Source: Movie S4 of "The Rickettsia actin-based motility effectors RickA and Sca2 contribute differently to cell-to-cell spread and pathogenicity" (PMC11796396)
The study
Rickettsia parkeri lives inside host cells and moves by polymerizing host actin, using two surface proteins, RickA and Sca2. The authors film transposon mutants lacking one or the other in cultured human lung epithelial cells (A549) to study how bacteria pass from an infected cell to a neighbor.

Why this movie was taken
It accompanies measurements of bacteria and host membrane during spread. Magenta is TagRFP-t-farnesyl (host plasma membrane); cyan is bacteria (GFPuv); F-actin (LifeAct-3xTagBFP) is gray in the related figures, but whether it is shown here is not stated. The strain is not named; the minutes:seconds clock suggests the sca2::Tn mutant (RickA motility only), imaged soon after infection. Spinning disc confocal, 60x objective, 33°C, frames 20 s apart. Single panel; printed clock 13:00 to 43:00, its zero not stated. Scale bar 5 µm. A yellow open arrowhead in the first frame is not explained. Video frames are repeated.

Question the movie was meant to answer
How do the bacterium and the host membrane around it change in position and shape over time?

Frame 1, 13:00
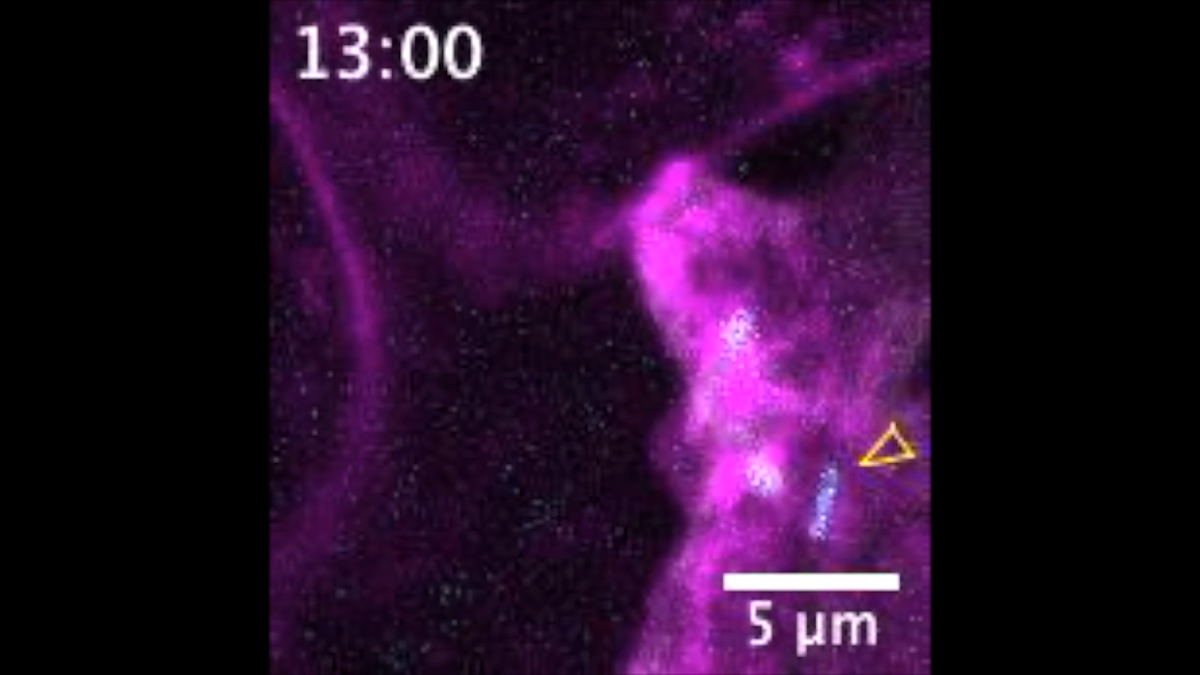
Rickettsia parkeri lives free in the host cytosol and turns the host's own actin into a motor. From other work, RickA activates the host Arp2/3 complex and drives movement early in infection, while Sca2 acts in a formin-like way and drives it later (PMC5964526). To spread, a bacterium must reach the host plasma membrane and enter a protrusion that the neighbor engulfs (PMC9237051). The movie tests how bacterium and membrane move relative to each other. If this is the sca2 mutant, as the clock suggests, any actin-driven movement would depend on RickA.

Now, one bacterium, a rod 2-3 µm long near the arrowhead, lies in the labelled cell a few micrometres inside its edge. It has no actin tail, and farnesyl signal over it is no stronger than around it beyond what the arrowhead itself adds, so it looks cytosolic and unwrapped. Two compact patches within the membrane-rich border are rich in F-actin, so the LifeAct channel is shown. Each probably marks a bacterium assembling actin, though the bright membrane there hides GFPuv. The strong farnesyl signal suggests folded, ruffled or overlapping membrane. The dark area beyond could be a gap or a poorly labelled neighbor. A single frame cannot show whether any bacterium is moving.

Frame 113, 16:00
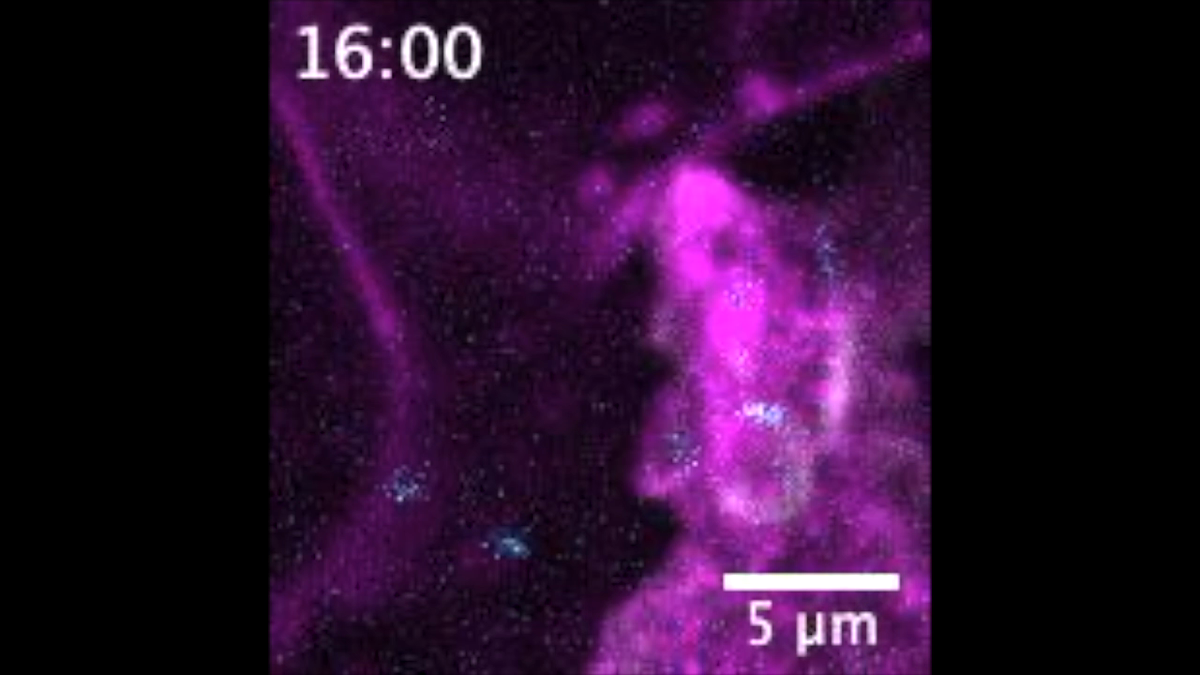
The bacteria are now moving on host actin, which the LifeAct signal shows as curved streaks trailing them.

The rod near the arrowhead creeps for about two minutes, then speeds up as a tail brightens behind it. It covers roughly 7 µm in all, nearly half of that in the last 20 s, heading along the inside of the membrane-rich border. A different bacterium lingers in the lower border beside a dense actin patch, then runs about 6 µm along the cell margin at 14:40-15:00, leaving a long curved tail as it passes out of view. A third, probably the upper border one, loops, its actin bending into a ring under 3 µm wide. Curved paths fit Arp2/3 networks activated by RickA, but do not prove the strain.

The membrane border also becomes more lobed. One lobe holds a faint GFPuv signal, but no membrane-sleeved protrusion is clear, so this is still movement within the host cell. The two dim signals across the dark area barely move.

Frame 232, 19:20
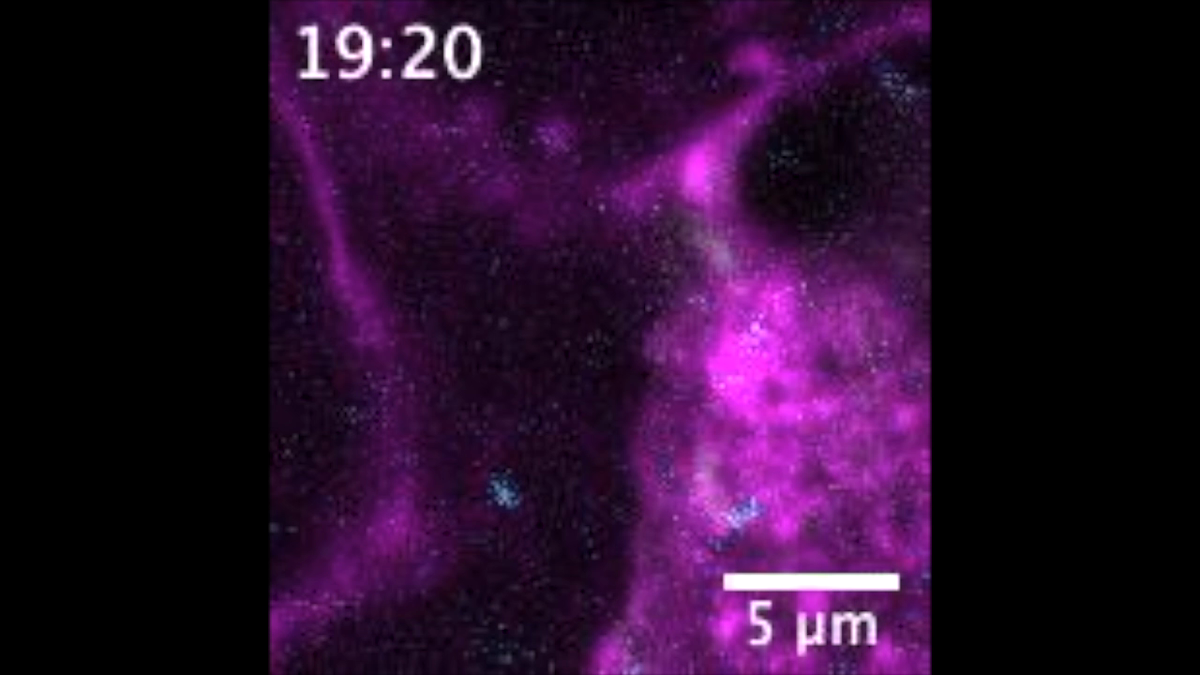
The bacterium marked at the start drives itself to the host cell's edge and stalls there, while another keeps circling inside. This rod, which had sped up toward 16:00, arcs about 4-5 µm in 40 s with its actin tail curved behind it, then slows sharply as it noses past the strongest farnesyl signal. By 17:40 its tail has become a short, dense patch. Membrane or cortex probably resists it there while actin keeps assembling. No clear membrane sleeve forms, so a protrusion is possible but unproven. Its GFPuv then fades, perhaps as it leaves focus, while the actin patch stays at the border. A bright rod seen once about 7 µm away at 18:40 has no tail and no farnesyl signal, so it is probably another bacterium, free in a neighbouring cell.

The looping bacterium keeps reorienting within 2-3 µm: toward the edge at 17:40, then inward again by 19:20 with a hooked tail. Tight turning probably wastes chances to push outward.

The host border around the stalled bacterium thins to a narrow bridge containing an actin streak, suggesting retraction or rearrangement. The bacterium in the dim area shifts only 1-2 µm, with no obvious tail.

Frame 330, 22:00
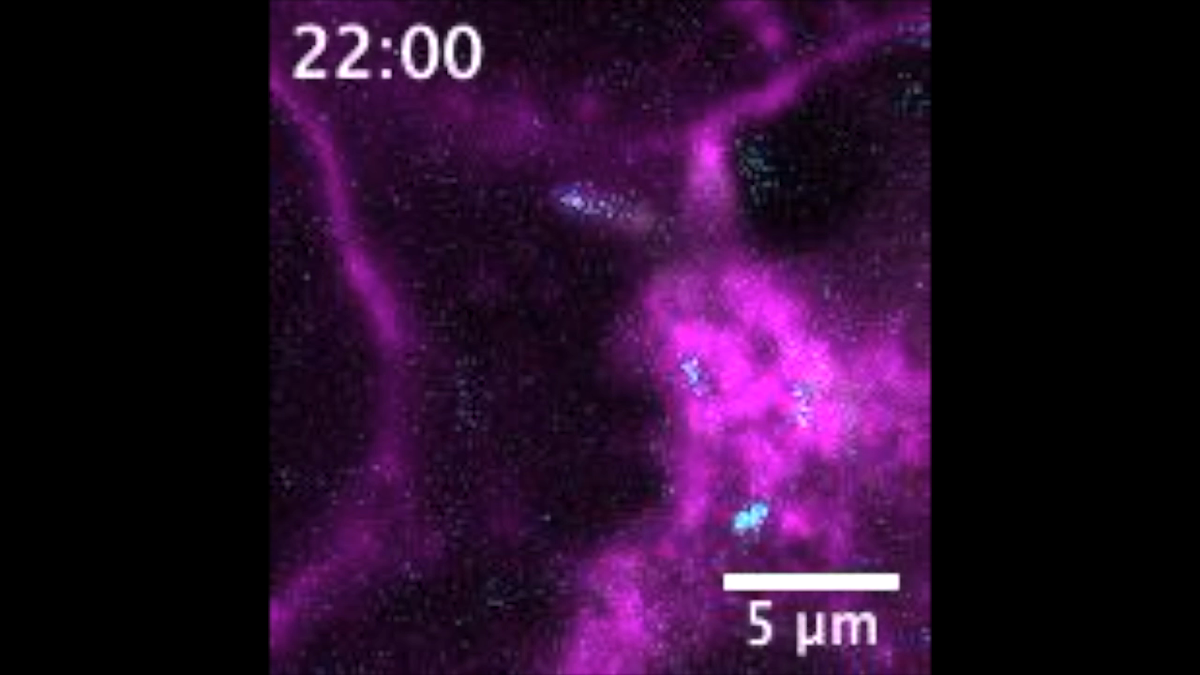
One bacterium has carried its actin motor past the strongly labelled host border, while others run or turn inside. By 19:40 a rod lies about 4 µm beyond the narrow bridge, its tail trailing back to the actin streak there. It is probably the stalled bacterium, the one marked by the arrowhead, so that stall was temporary. Farnesyl signal covers the rod as well as its tail, whereas bacteria loose in the dark area carry none. It has therefore probably taken a sleeve of host membrane with it and sits in a protrusion, although the sleeve is too thin to see as two walls. It gains about 1 µm by 21:00, then slips back about 1.5 µm by 22:00 as rod and tail together shorten. A resisting membrane could cause this, but so could tilting or actin loss.

A new bacterium enters along the margin and turns inward, gaining roughly 5 µm between 20:40 and 21:00. Its tail keeps the curve of its path, then is gone by 21:40, consistent with rapid disassembly. Its stretched GFPuv may be motion or two rods. A brighter rod follows more slowly without an obvious tail. The looping bacterium's identity is lost. The host margin folds into a deeper notch, and the dim-area bacterium fades, probably leaving focus.

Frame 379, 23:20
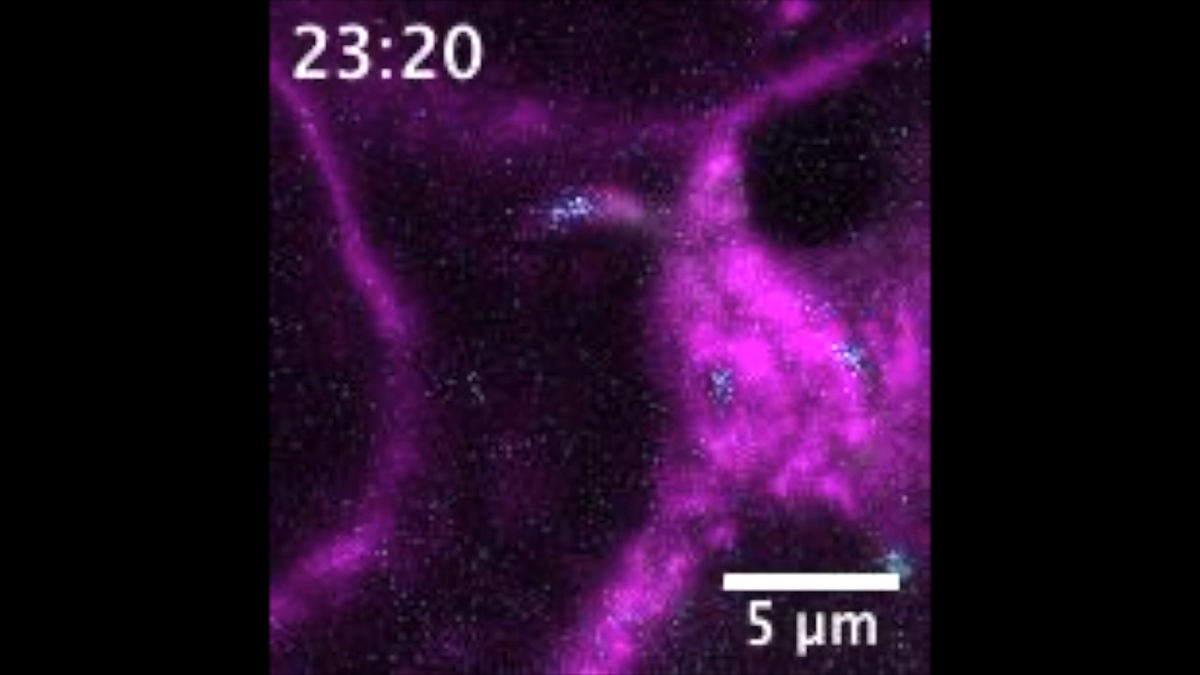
The bacterium beyond the host border is held in a membrane protrusion while actin persists behind it. Its tip drifts back and recovers within about 1 µm. Farnesyl signal continues to cover the rod, and by 23:20 it also arches along the bent tail, back toward the border, although a small movement between channel exposures could sharpen that arch. A tethering or resisting membrane would explain why the bacterium stalls and bends; nothing shows engulfment yet.

Inside, the bright rod travels about 4 µm away from that border in 80 s, still without an obvious tail, so its actin may be sparse or out of plane. A bacterium in the membrane-rich region waits, shifts, then probably turns to run along a membrane fold, while its neighbour stays within about 1 µm.

The host bridge thickens and the notch smooths, so the earlier thinning was reversible remodelling, not steady retraction. The dim-area bacterium briefly reappears at 22:40, supporting loss of focus.

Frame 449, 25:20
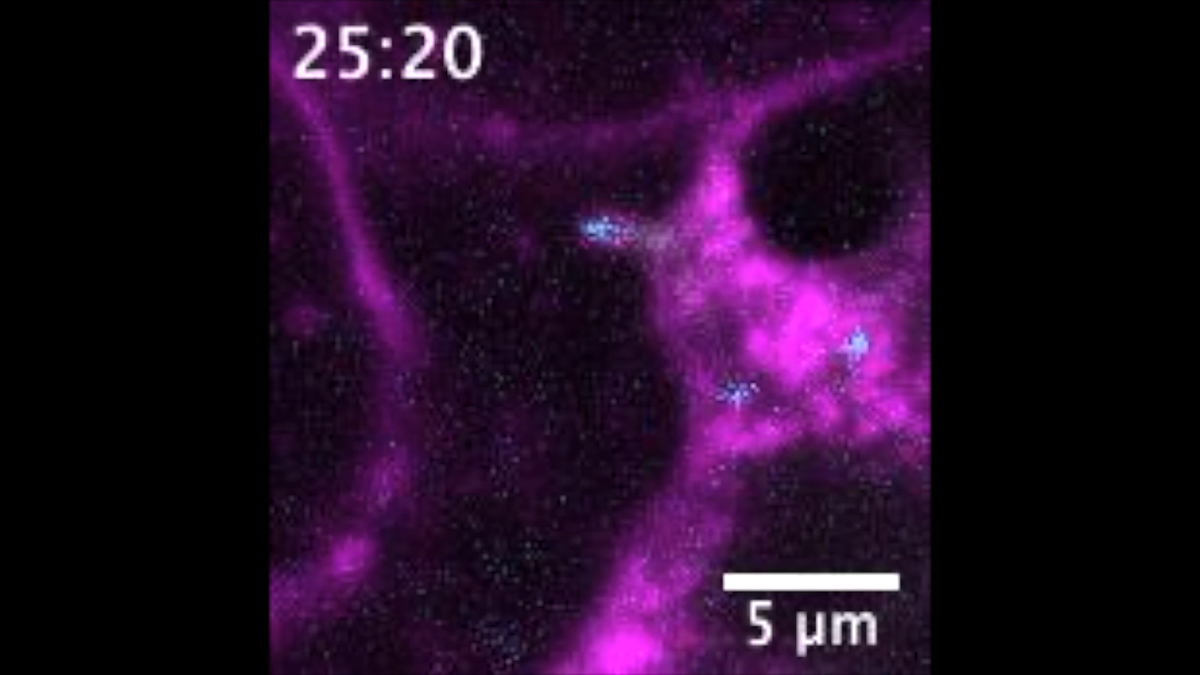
The bacterium beyond the host border loses ground even though actin persists behind it. Its tip slips back about 1 µm, mostly by 24:20, and the bent tail becomes a short, straight stub running to the border. Membrane tension pulling back while the actin tail shortens would explain this, though tilting could contribute. The bright farnesyl arch along the tail was brief, but farnesyl signal still surrounds the rod, so the bacterium remains wrapped in host membrane. There is still no sign of engulfment.

Inside the host cell, one bacterium swings from lying along the border to roughly perpendicular to it, moving only about 0.5 µm. It is probably being nudged by weak or uneven actin forces, or by surrounding membranes and flow. Another probably crosses the membrane-rich region toward it by 24:40, covering about 3 µm. The bright one near the fold at 25:20 could be the same bacterium returning or a different one.

The membrane-rich region compacts as its lower margin draws up by 1-2 µm, so the host surface keeps remodelling while the outer bacterium stays close to the border.

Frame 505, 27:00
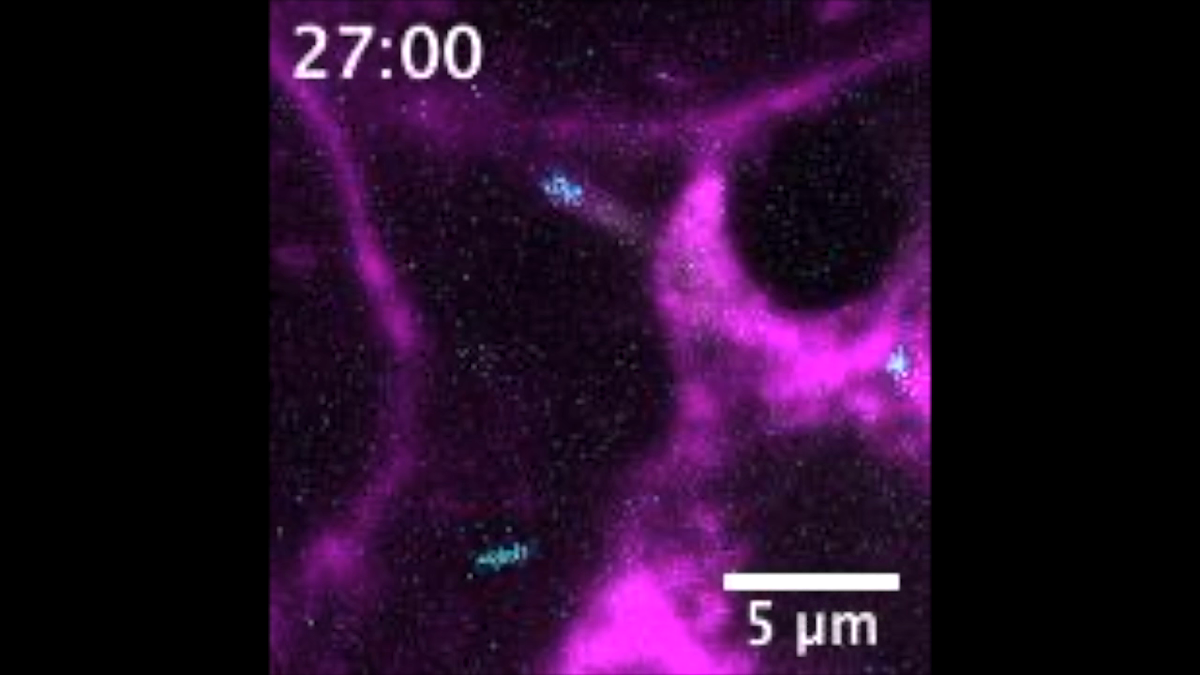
The outer bacterium regains ground, so its earlier slide back was not a final retreat. Between 25:40 and 26:20 the rod pivots and its tip advances about 1.5 µm, while its actin tail lengthens back toward the border; then it holds. Renewed assembly overcoming membrane tension would explain this, though a tilt back into focus could contribute. It stays tethered near one base, as expected in a protrusion, and host farnesyl signal still covers the rod.

A second rod comes into focus in the dark area at 26:00, turns roughly 90° by 26:40 and shifts about 2 µm, without a visible tail or matching membrane signal. It looks cytosolic, so this area is more likely the interior of a weakly labelled neighbour than an empty gap.

In the host, the rounded dark compartment bulges about 1.5 µm into the membrane-rich region, squeezing it into a cup. One bacterium there fades by 26:40, perhaps out of focus; the other shifts about 1 µm away from the border.

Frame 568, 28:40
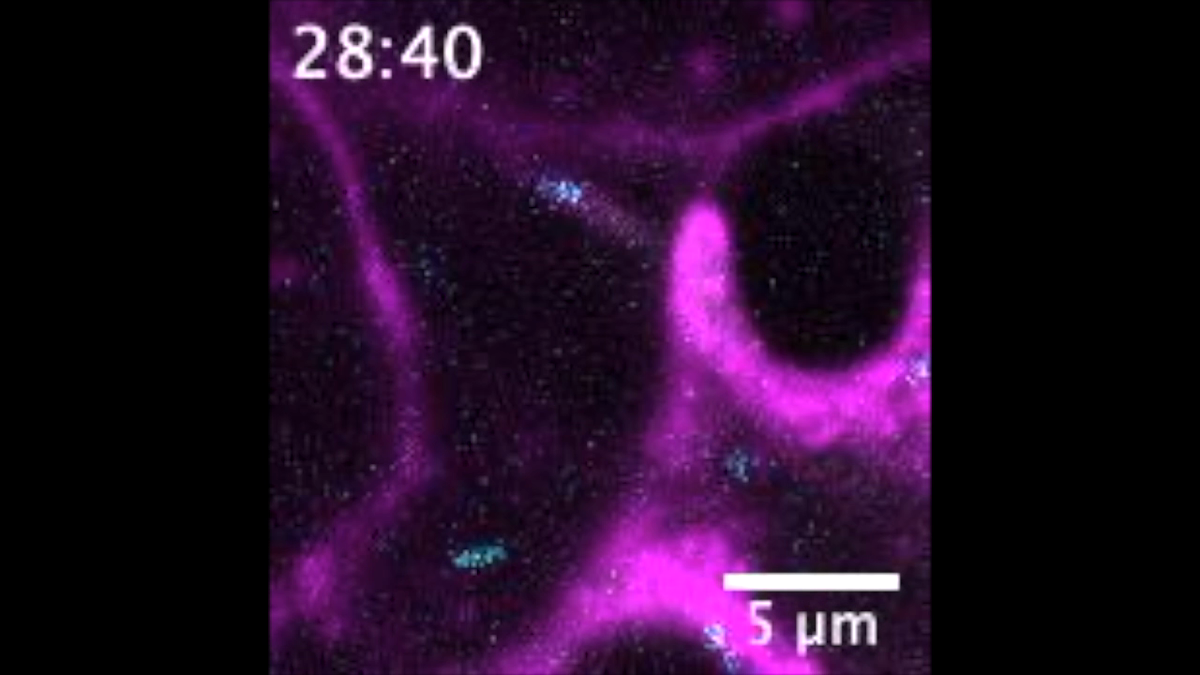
The outer bacterium now holds in place while the host surface around its base reshapes. Its tip stays within about 0.5 µm and its actin tail still points back to the border, although the nearby farnesyl-rich lobe draws back nearly 1 µm at its upper end. Continued actin assembly balanced by membrane resistance could explain this stall. Farnesyl signal still marks the rod and tail as wrapped in donor membrane, with no sign of engulfment.

The rounded dark compartment, either a vacuole or part of another cell, pushes nearly 2 µm farther into the membrane-rich region and draws it into a thinner, smoother cup. A dim bacterium just beneath is displaced in the same direction by a similar distance, with no obvious tail, so it is probably carried by the deforming cytoplasm rather than propelling itself. Another dark compartment opens in the lower membrane-rich region, with GFPuv signal along its edge.

In the weakly labelled neighbour, the tailless rod rocks but shifts less than 1 µm, suggesting passive motion.

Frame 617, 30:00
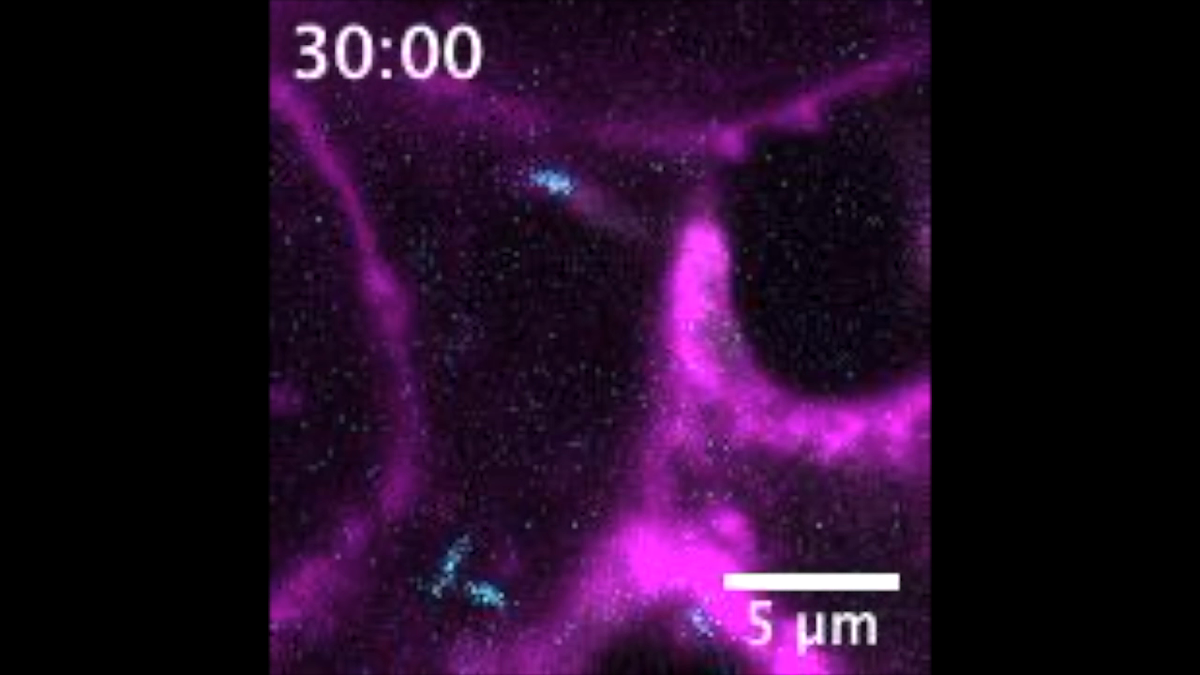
The outer bacterium stays stalled while its actin tail weakens: its tip creeps outward by only about 0.3 µm, and the tail still points to the host border but is fainter. Assembly now probably just balances filament loss and membrane resistance, though a slight focus change could also dim the tail. The farnesyl-rich lobe at the tail's base draws back another 0.5 µm without pulling the bacterium with it, so the two are not rigidly coupled. Farnesyl signal still covers the rod; engulfment is not visible.

In the weakly labelled neighbour, the tailless rod swings steeply upright between 29:00 and 29:40, and by 30:00 a second rod lies against one end in a V. Combined rod length nearly doubles in 20 s, too fast for growth, so the second probably came into focus; sister cells hinging apart after division are less likely.

The dark compartment pushes about 1 µm farther into the host's membrane-rich region, whose cup thins and turns patchy. Small farnesyl-marked knobs appear at its upper border from 29:40, perhaps ruffles or blebs. The dim bacterium beneath fades by 29:20, probably leaving focus.

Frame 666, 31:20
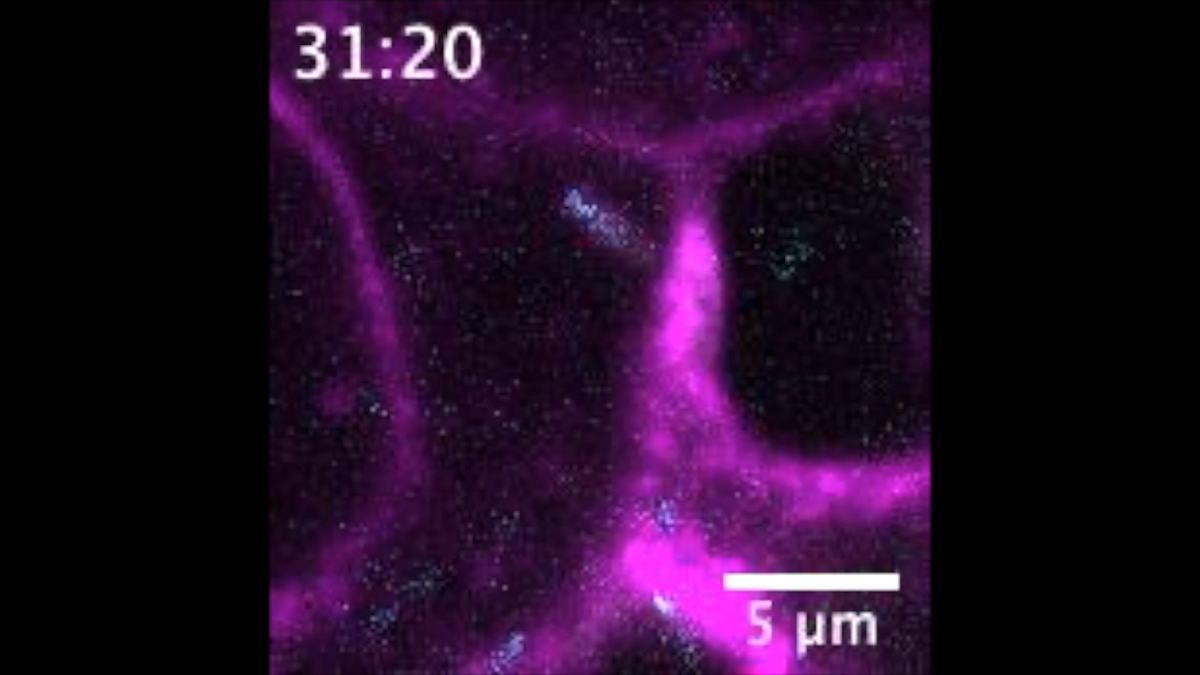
The outer bacterium loses ground again. Its tip slips back nearly 1.5 µm, mostly between 30:20 and 31:00, then holds, while the actin tail shortens toward the host border and the rod dims. The balance has probably tipped from actin assembly toward filament loss and membrane pull, although tilting could contribute. The farnesyl-rich lobe at its base moves only slightly, so the lobe is not dragging it back. Donor membrane signal still covers the rod, and no engulfment is visible.

The dark compartment advances nearly 2 µm, squeezing the host's membrane-rich region, and its upper knobs smooth out, fitting transient ruffles or blebs. A bacterium in the squeezed region drifts the same way by less than 1 µm, probably carried along. Faint GFPuv appears inside the compartment from 31:00; if it is an out-of-focus bacterium, part of another cell becomes likelier than an empty vacuole.

In the weakly labelled neighbour, the V separates by 30:20 into two bacteria about 2 µm apart. They move without visible tails, so diffusion or cytoplasmic flow may be enough.

